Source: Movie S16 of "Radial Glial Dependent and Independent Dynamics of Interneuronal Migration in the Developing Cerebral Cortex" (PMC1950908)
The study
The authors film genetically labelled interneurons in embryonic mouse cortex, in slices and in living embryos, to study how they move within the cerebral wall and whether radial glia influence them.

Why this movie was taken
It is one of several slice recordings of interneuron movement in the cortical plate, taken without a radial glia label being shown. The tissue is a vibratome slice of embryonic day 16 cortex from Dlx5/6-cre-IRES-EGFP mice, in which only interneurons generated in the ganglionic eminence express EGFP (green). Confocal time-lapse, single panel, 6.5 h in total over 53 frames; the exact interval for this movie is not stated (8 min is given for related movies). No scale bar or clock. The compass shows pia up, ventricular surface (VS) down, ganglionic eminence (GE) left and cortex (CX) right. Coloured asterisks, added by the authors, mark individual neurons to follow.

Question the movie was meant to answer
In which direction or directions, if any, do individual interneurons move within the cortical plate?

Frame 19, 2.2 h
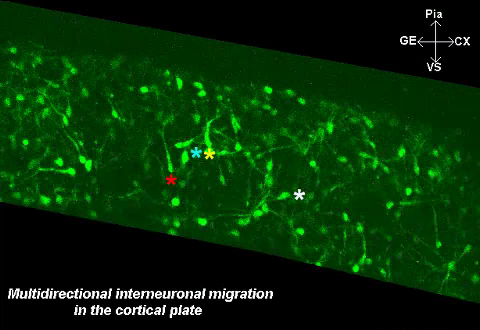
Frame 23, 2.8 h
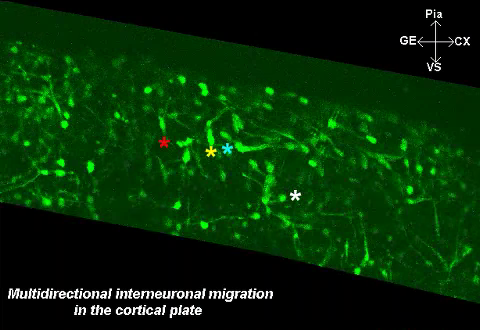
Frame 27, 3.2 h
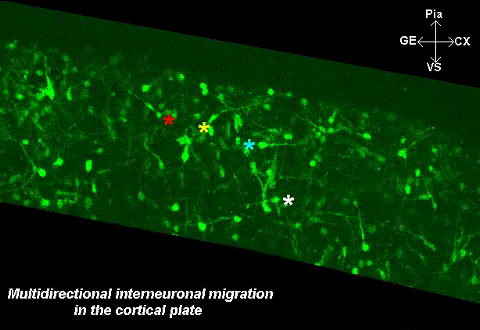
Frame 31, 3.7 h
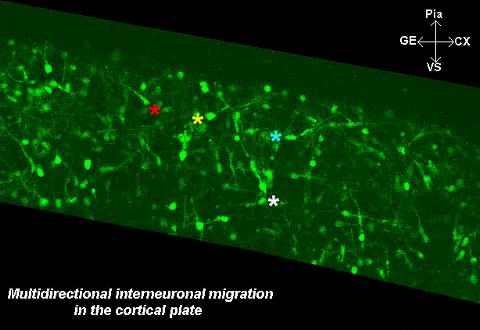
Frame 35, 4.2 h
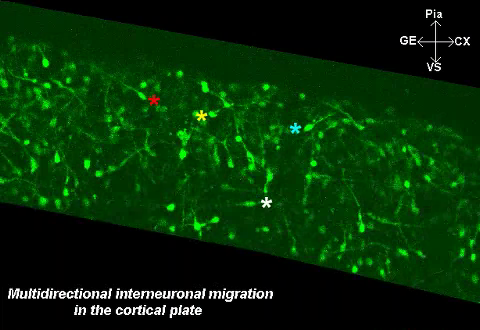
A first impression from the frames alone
A tangential neuron closes on a stationary interneuron, docks for about an hour, and a cell then leaves GE-ward as another extends toward the pia. Seen: a thin process joins a round cell near the VS to an elongated soma on its CX side. The gap shrinks in steps from 2.8 h until the two touch at about 4.6 h, while the round cell hardly moves. From 5.0 h the bright group has a short GE-directed process and by 5.4 h a long straight pia-directed one. At about 6.1 h one body lies GE-ward of the group while the radial cell remains. Inference: the traveller may have moved along a process in contact with the stationary cell, paused on contact, then passed it and continued. Contact might also have prompted one cell to turn radial. The notes describe pieces of this but not the sequence.

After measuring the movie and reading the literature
Migrating neuron meets another, waits, then moves on
In one movie of a slice of embryonic mouse cortex, one migrating inhibitory neuron moves up to a second, rests beside it for about 75 minutes and then jumps past it; the second cell had begun to turn toward the brain surface before their cell bodies met, and whether the two touch or influence each other is untested.

What cannot be settled comes first. This display has no depth and no glial label, and one event cannot show cause. The automatic search for repeats in S15, S17 and S19 found no comparable docking, but it also missed the known one, so repetition is untested.

The sequence itself is real, one pair in one movie. An elongated neuron with a long GE-directed process closes on a bright cell deep in the plate. Its soma moves in steps, with a hold at frames 25-29, until the two bodies merge in projection at frame 37, about 4.5 h. They stay together for about ten intervals, 75 minutes; most displacement in that time is tissue drift. A swelling forms in the GE-side process over frames 42-48, and a soma then jumps into it. Size and brightness match it to the traveller, and match the remaining pia-directed cell to the partner, although a third cell overlaps the traveller's range. That the traveller paused and passed is therefore supported, by inference.

The partner was not stationary from the start. It descended about 18 px until frame 26 and then stopped. Its pia-directed process was growing from frame 24, an hour or more before the somata met, so soma contact did not start its radial turn. The traveller's thin process arrived earlier, at about frames 18-20, and could have contributed; the descent showed no change of rate on arrival. A third neuron enters from the crop edge at frame 41 and later climbs pia-ward.

The simplest account is crossing traffic. Interneurons advance by swelling, pause and jump, and their pausing is under intrinsic control. Of 55 long rests among automatically tracked movers in four movies, 35 occurred with no detected cell within 10 px, and proximity brought no clear slowing. Evidence against is real: a rest this long in mid-journey was found in only 14 of 174 movers, 1 of 44 in this movie; it exceeds the traveller's earlier hold and the 31-minute mean from another assay; and it starts when the bodies meet. Contact-prolonged pausing stays possible, at about 22%.

The source paper reports each movement and plots turning, passing and attachment at radial glia, but nothing examined mentions this pair. The nearest paper on interneuron contact, PMC9642031, notes short-term contacts in explants. What is left as new is one slice example of known behaviour.

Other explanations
1. Contact with S prolongs T's pause. For: rest starts as somata meet, outlasts T's earlier hold, and is matched mid-track by only 14 of 174 movers. Against: n = 1; 35 of 55 long rests occur with no detected cell within 10 px. About 22%.
2. T's leading process reaching S makes S stop and turn. For: the process spans to S by about frames 18-20, S's pia process grows from frame 24 and its descent ends near frame 26; S's descent was steady at 0.5-0.67 px/frame over frames 10-26, so it had not already stopped when the process arrived. Against: no change of rate at arrival (0.5, 0.6, 0.67 px/frame over frames 14-26); about 45 min lag; inward cells turning back is known; n = 1; part of the process could belong to S, which had a short CX-side prong at frames 14-17. About 10%.
3. Soma contact makes S turn radial (first reader). Contradicted by timing, 0 of 1 event: pia process precedes soma contact by 1-1.6 h. Under 3%. It could still have affected S's later move.
4. Different depths, overlap only. No z information; a crossing without touch looks the same. About 35%, overlapping with the preferred reading.
5. The GE-ward body comes from outside, or swaps identity with C. Its process and swelling were visible for about 50 min and its brightness matches T, but C's overlaps; about 8%. C as a division product: about 4%, since C lies on a strand already reaching the crop edge and adds area.
6. T pauses on an unlabelled radial glial fibre. The paper reports 16.2% pausing at processes and Fig 3B plots 'attach'. Glia are not shown here; untested, and compatible with the preferred account.

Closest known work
Nearest for interneuron-interneuron contact: PMC9642031 (opened at passages). Dlx5/6-Cre-IRES-eGFP interneurons leaving MGE explants make plenty of short-term contacts with neighbouring migrating cells. Left as new: only one slice example with an approach, a 75 min rest and a departure, in projection.
PMC1950908 (opened; source): same movie, same directions, pauses and turns at radial glia; no interneuron partner described.
PMC7642122 (opened at passages): pauses of about 31 min between jumps, swelling before each jump; no partner cell; tracking was stopped for cells stationary for 60 min, so its mean may understate long rests.
PMC5847171 (opened at passages): pausing is regulated within the cell and asynchronous; no contact analysis in the passages read.
PMC3236753 (opened at passages): multidirectional, discontinuous movement in vivo, about 40% stationary; marginal zone, neonatal.
PMC5483635 (opened at passages): cerebellar review of contacts and transient arrest; other cell types.
PMC11412908 (abstract only): tangential-to-radial switch by leading-process dynamics; no contact trigger in the abstract.

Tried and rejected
Splice, drift or bleaching as the source: rejected, though drift makes most of the GE-ward creep during docking. Division to explain three bodies: unlikely. Slowing near neighbours: not seen in four movies, low power because few detections are closer than 7 px. Automatic search for dockings: failed its positive control, discarded. My first claim that the dock is unexceptional because 23-39% of movers rest 10 intervals or more was too generous: it included rests at track ends, and only 14 of 174 rest mid-track. My first claim that S was slowing since frame 10, before the process arrived, is also narrowed: after drift correction its descent was roughly steady from frame 10 to 26. Soma contact as trigger of the radial turn: rejected on timing.

